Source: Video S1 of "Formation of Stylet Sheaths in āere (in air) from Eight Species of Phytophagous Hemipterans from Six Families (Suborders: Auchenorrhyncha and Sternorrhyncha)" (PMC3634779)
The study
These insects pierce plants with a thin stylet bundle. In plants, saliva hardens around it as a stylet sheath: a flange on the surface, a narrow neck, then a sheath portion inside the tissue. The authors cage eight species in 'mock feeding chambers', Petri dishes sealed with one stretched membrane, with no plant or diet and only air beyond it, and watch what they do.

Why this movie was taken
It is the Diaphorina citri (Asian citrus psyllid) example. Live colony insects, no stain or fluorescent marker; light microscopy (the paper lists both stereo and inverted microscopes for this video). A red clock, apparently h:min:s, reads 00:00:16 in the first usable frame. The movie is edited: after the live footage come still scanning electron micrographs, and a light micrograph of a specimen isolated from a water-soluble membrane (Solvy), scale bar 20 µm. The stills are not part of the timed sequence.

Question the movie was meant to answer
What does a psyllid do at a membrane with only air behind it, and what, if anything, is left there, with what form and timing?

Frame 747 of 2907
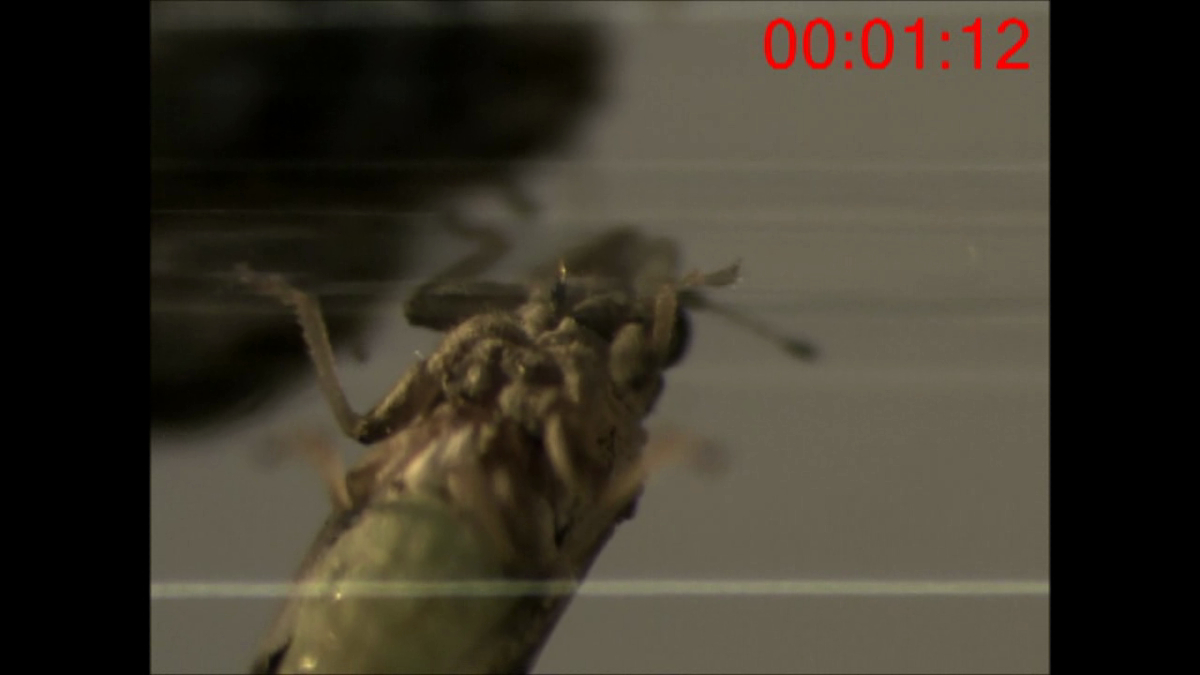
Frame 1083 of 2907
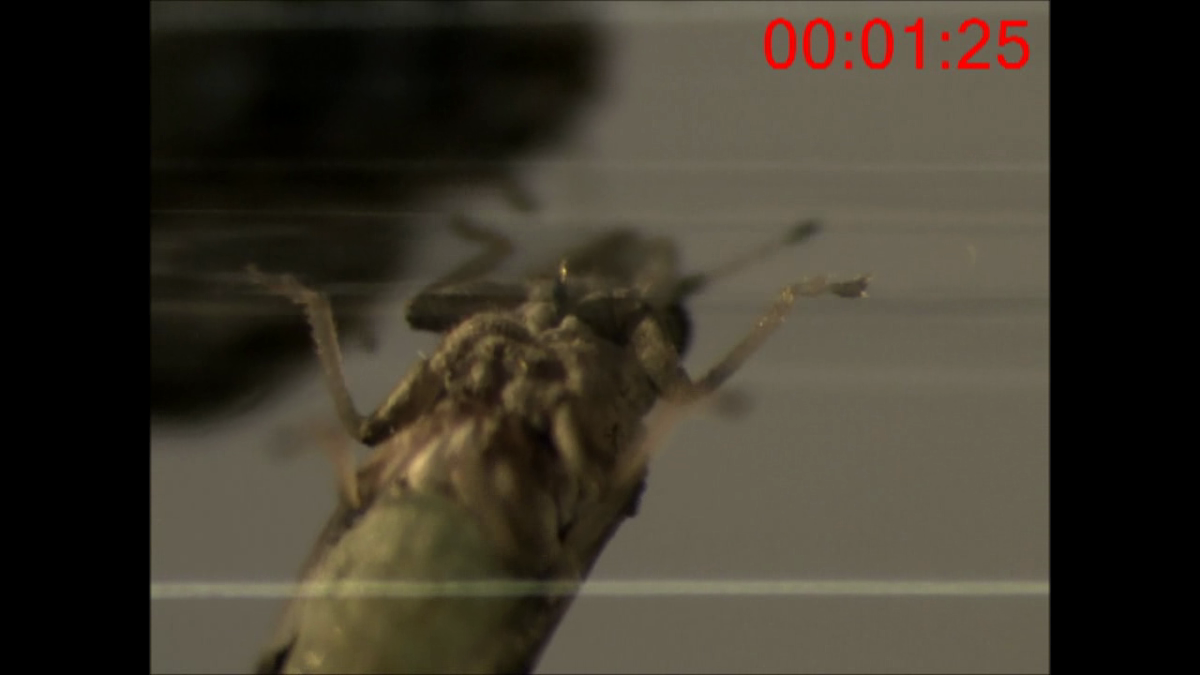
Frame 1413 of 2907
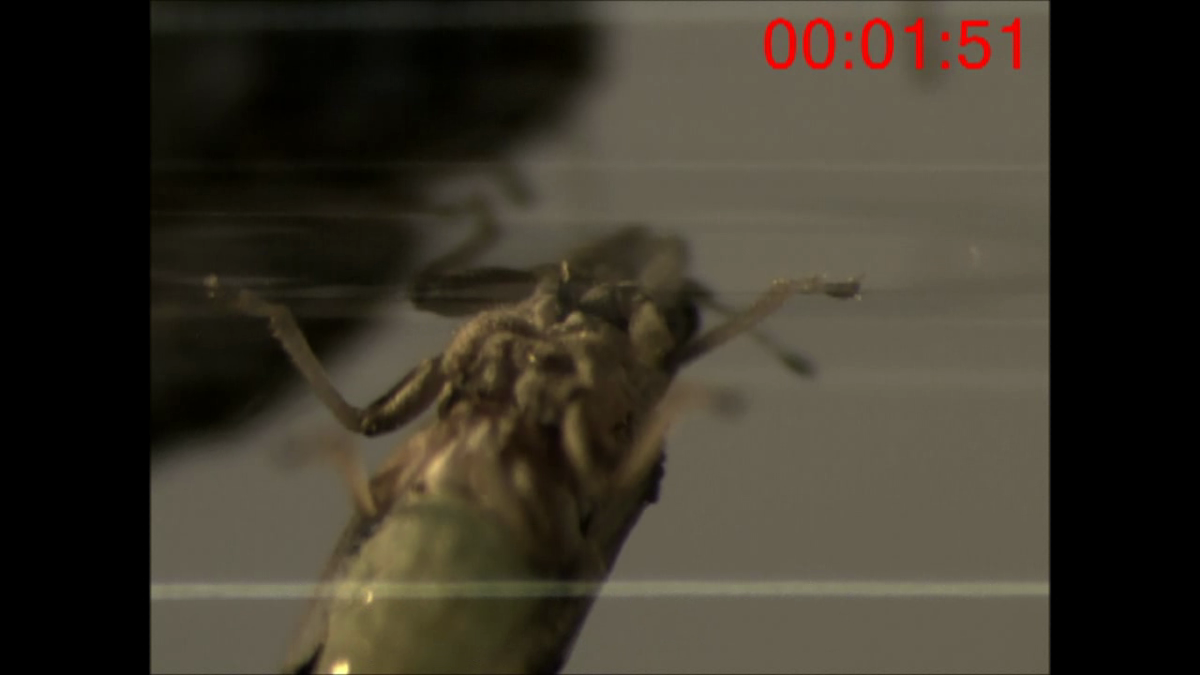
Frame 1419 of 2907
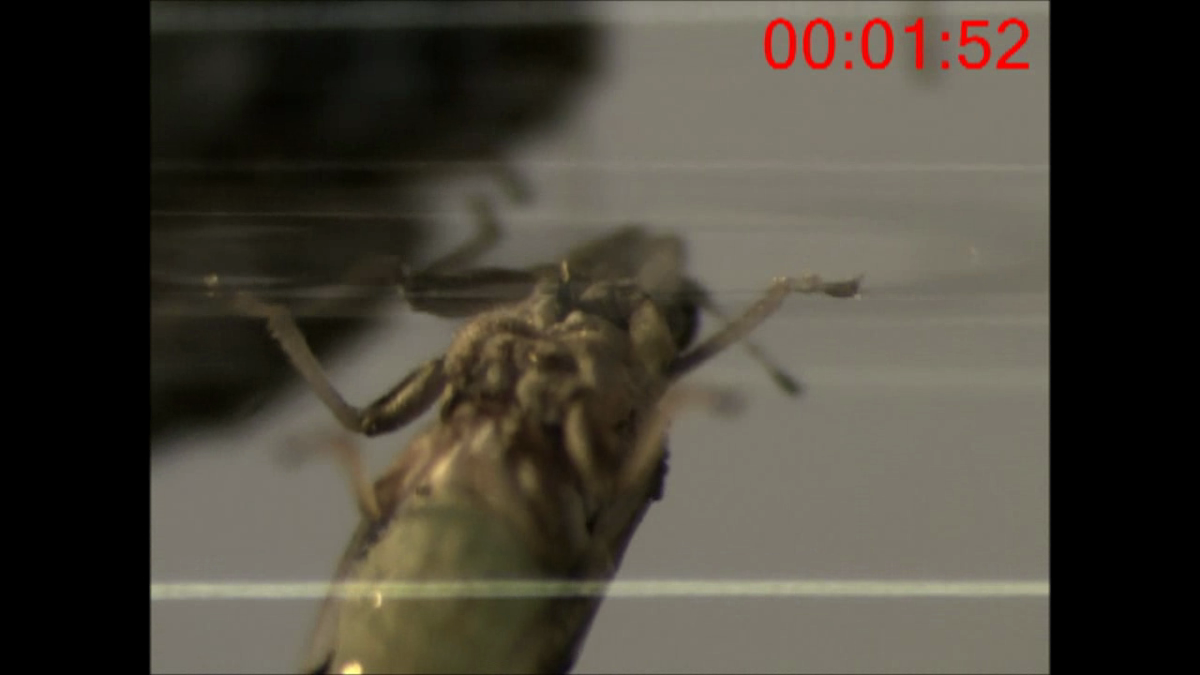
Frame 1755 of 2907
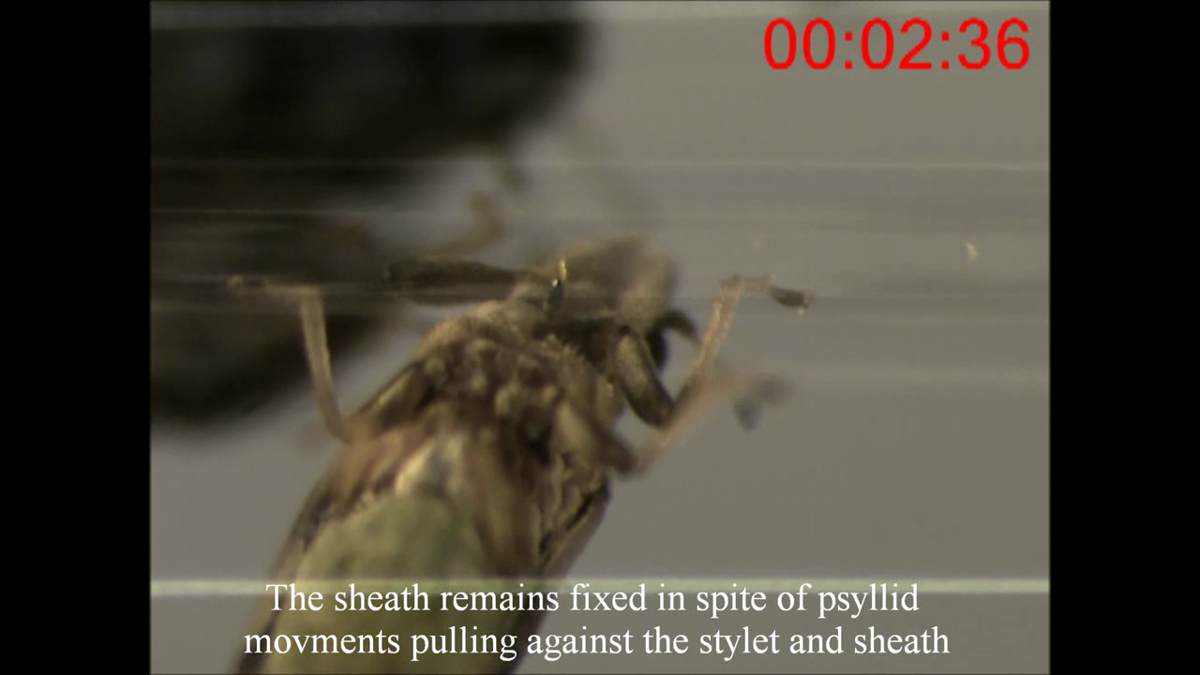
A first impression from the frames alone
Elastic, spring-back stage between free waving and stillness. Seen: the probe swings freely to about 1:24. After a cut it bends only briefly at about 1:42 and 1:44, returning each time to the same straight form, and then stays nearly still. Inference: the saliva may pass through a soft elastic gel state around the stylets, not a single liquid-to-solid step. Confounds: the stylets are themselves elastic, and the legs and body are repositioned across the same cut (1:28-1:42), so a change in motor behaviour could also end the waving.

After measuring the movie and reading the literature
Psyllid's probe kinks and straightens before stilling
In one filmed psyllid probing into air, the outer half of the saliva-coated probe was seen to kink and straighten twice before going still, but the sheath it left behind was itself kinked, so the straight form cannot be assumed to be the resting shape and no elastic stage is shown.

The tests that would show an elastic stage cannot be made from this movie: stylets are not visible inside the sheath, there is no bare-stylet or force comparison, and frames are 0.2 s apart. What follows concerns one psyllid and one probe.

The insect pushes its stylets through plastic film into air and coats them with saliva. The first reader saw free waving, then, after a cut, two brief bends that returned to the same straight form, and suggested a soft elastic gel stage.

The bends are real. At 1:42 and 1:44 the outer half of the probe kinks right by about 2.5-4 px, and 2 of 2 visible returns end at the same straight offset, where scatter is about 0.1 px. Waving earlier gave changes of about 2.2 px per sample.

Two details need correcting. Fast waving had subsided by about 1:25 and the kink began at 1:27, both before the cut; the probe is bent on both sides of the missing 1:28-1:41. The movie therefore shows two or three bend episodes.

The end of the movie questions the straight form as the rest shape. The one abandoned sheath is kinked: its outline matches 8 of 11 and 3 of 3 bent frames, but none of 59 straight frames at 1:43, 1:45-1:51 and 8:36-8:39. A neighbouring deposit keeps its orientation, so a global change of view is unlikely. Against this, four unrelated frames of 115 also match, each fit is the best of several vertical shifts, the abandoned kink is stronger than the live bends, and 31 s are missing before it is seen. A new droplet or branch could have been added then.

My best guess, at about 50%, is that the stylets move the outer probe between kinked and straight forms while its coat is compliant or being added to. A stylet tip bending beyond an already rigid inner sheath, or true elastic recoil, remains possible. A coat that set in the kink and was later splinted straight is a more novel option, but weak.

None of the other five movies shows the same bends, though I measured only one, for a different event. There a sharpshooter's sheath end draws back over about 1 s as the mouthparts withdraw; the authors already call it pliable.

The nearest paper is the source itself. It states that sheath material appears to solidify from 1:00 to 1:45 and that sideways movement becomes restricted, and shows angled and forked sheaths (Figs 1, 5). Aphid work describes oxygen-dependent hardening. What is left as new is a small measured detail from one insect.

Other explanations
(a) Elastic gel stage with spring-back to straight, the first reader's idea: about 20%. For: straight offset regained 2 of 2 times, then stillness. Against: 1 of 1 detached sheath is kinked; the bend spans both sides of the gap; stylets are elastic too. Untested: recoil time, stiffness, bare stylets. If the kink was added in the gap, the main evidence against this rival disappears.
(b) Purely motor: a stylet tip bends beyond an already rigid inner sheath, then the insect stops: about 25%. For: only the outer half kinks; waving subsides before the cut; legs are repositioned. Against: the outer half looks reflective, apparently coated, in both forms, though a coat cannot be proved at this resolution.
(c) Focus, drift, registration or dissolve artefact: about 5%. The base is steady during the bends (base-minus-labium SD 0.10-0.24 px) and the 1:44 bend is far from a cut.
(d) A separate challenge to the kinked-rest reading, not to the bends: the detached kink is a new branch, a droplet secreted on withdrawal, or coincidence. At least as likely as not; the neighbouring deposit argues only against a global change of view.

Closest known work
Nearest: PMC3634779 (source; opened). Same: apparent solidification at 1:00-1:45, restricted lateral movement, angled D. citri sheaths, pliability in the sharpshooter. Left as new: only the measured timing and size of two bends in one probe, their start before the cut, and the kinked outline of its one abandoned sheath.
PMC3462764 (opened by keyword; aphids): gel saliva hardens soon after secretion, oxygen-dependently, and seems to stay fluid longer at low oxygen; no mechanics over time. PMC5156713 (opened by keyword; review): drops pierced by the stylet then harden; side branches reflect switching of movement and secretion; no compliance data. PMC9332473 (abstract in search only; not opened): silencing a planthopper mucin-like protein alters sheaths.

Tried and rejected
First tracker merged the probe with a bright edge before frame 1045; its offsets there are discarded in favour of the ridge tracker. Offsets after 1496 are affected by body and focus movement and not used for stiffness. No recoil-time fit: one or two samples per return. First S4 segmentation broke up; in a check only the free end in x is usable, frame 1237 failed, and it cannot show that the stylets were already out. The S4 end moves by 3, 5, 5, 4, 4, 2, 1, 1 px per sample: this slows late but is not a simple decay, so I drop any relaxation claim. Searches for sheath mechanics returned none. No tool calls remain for Figures 3, 4 and 6 or for a measured mealybug comparison.

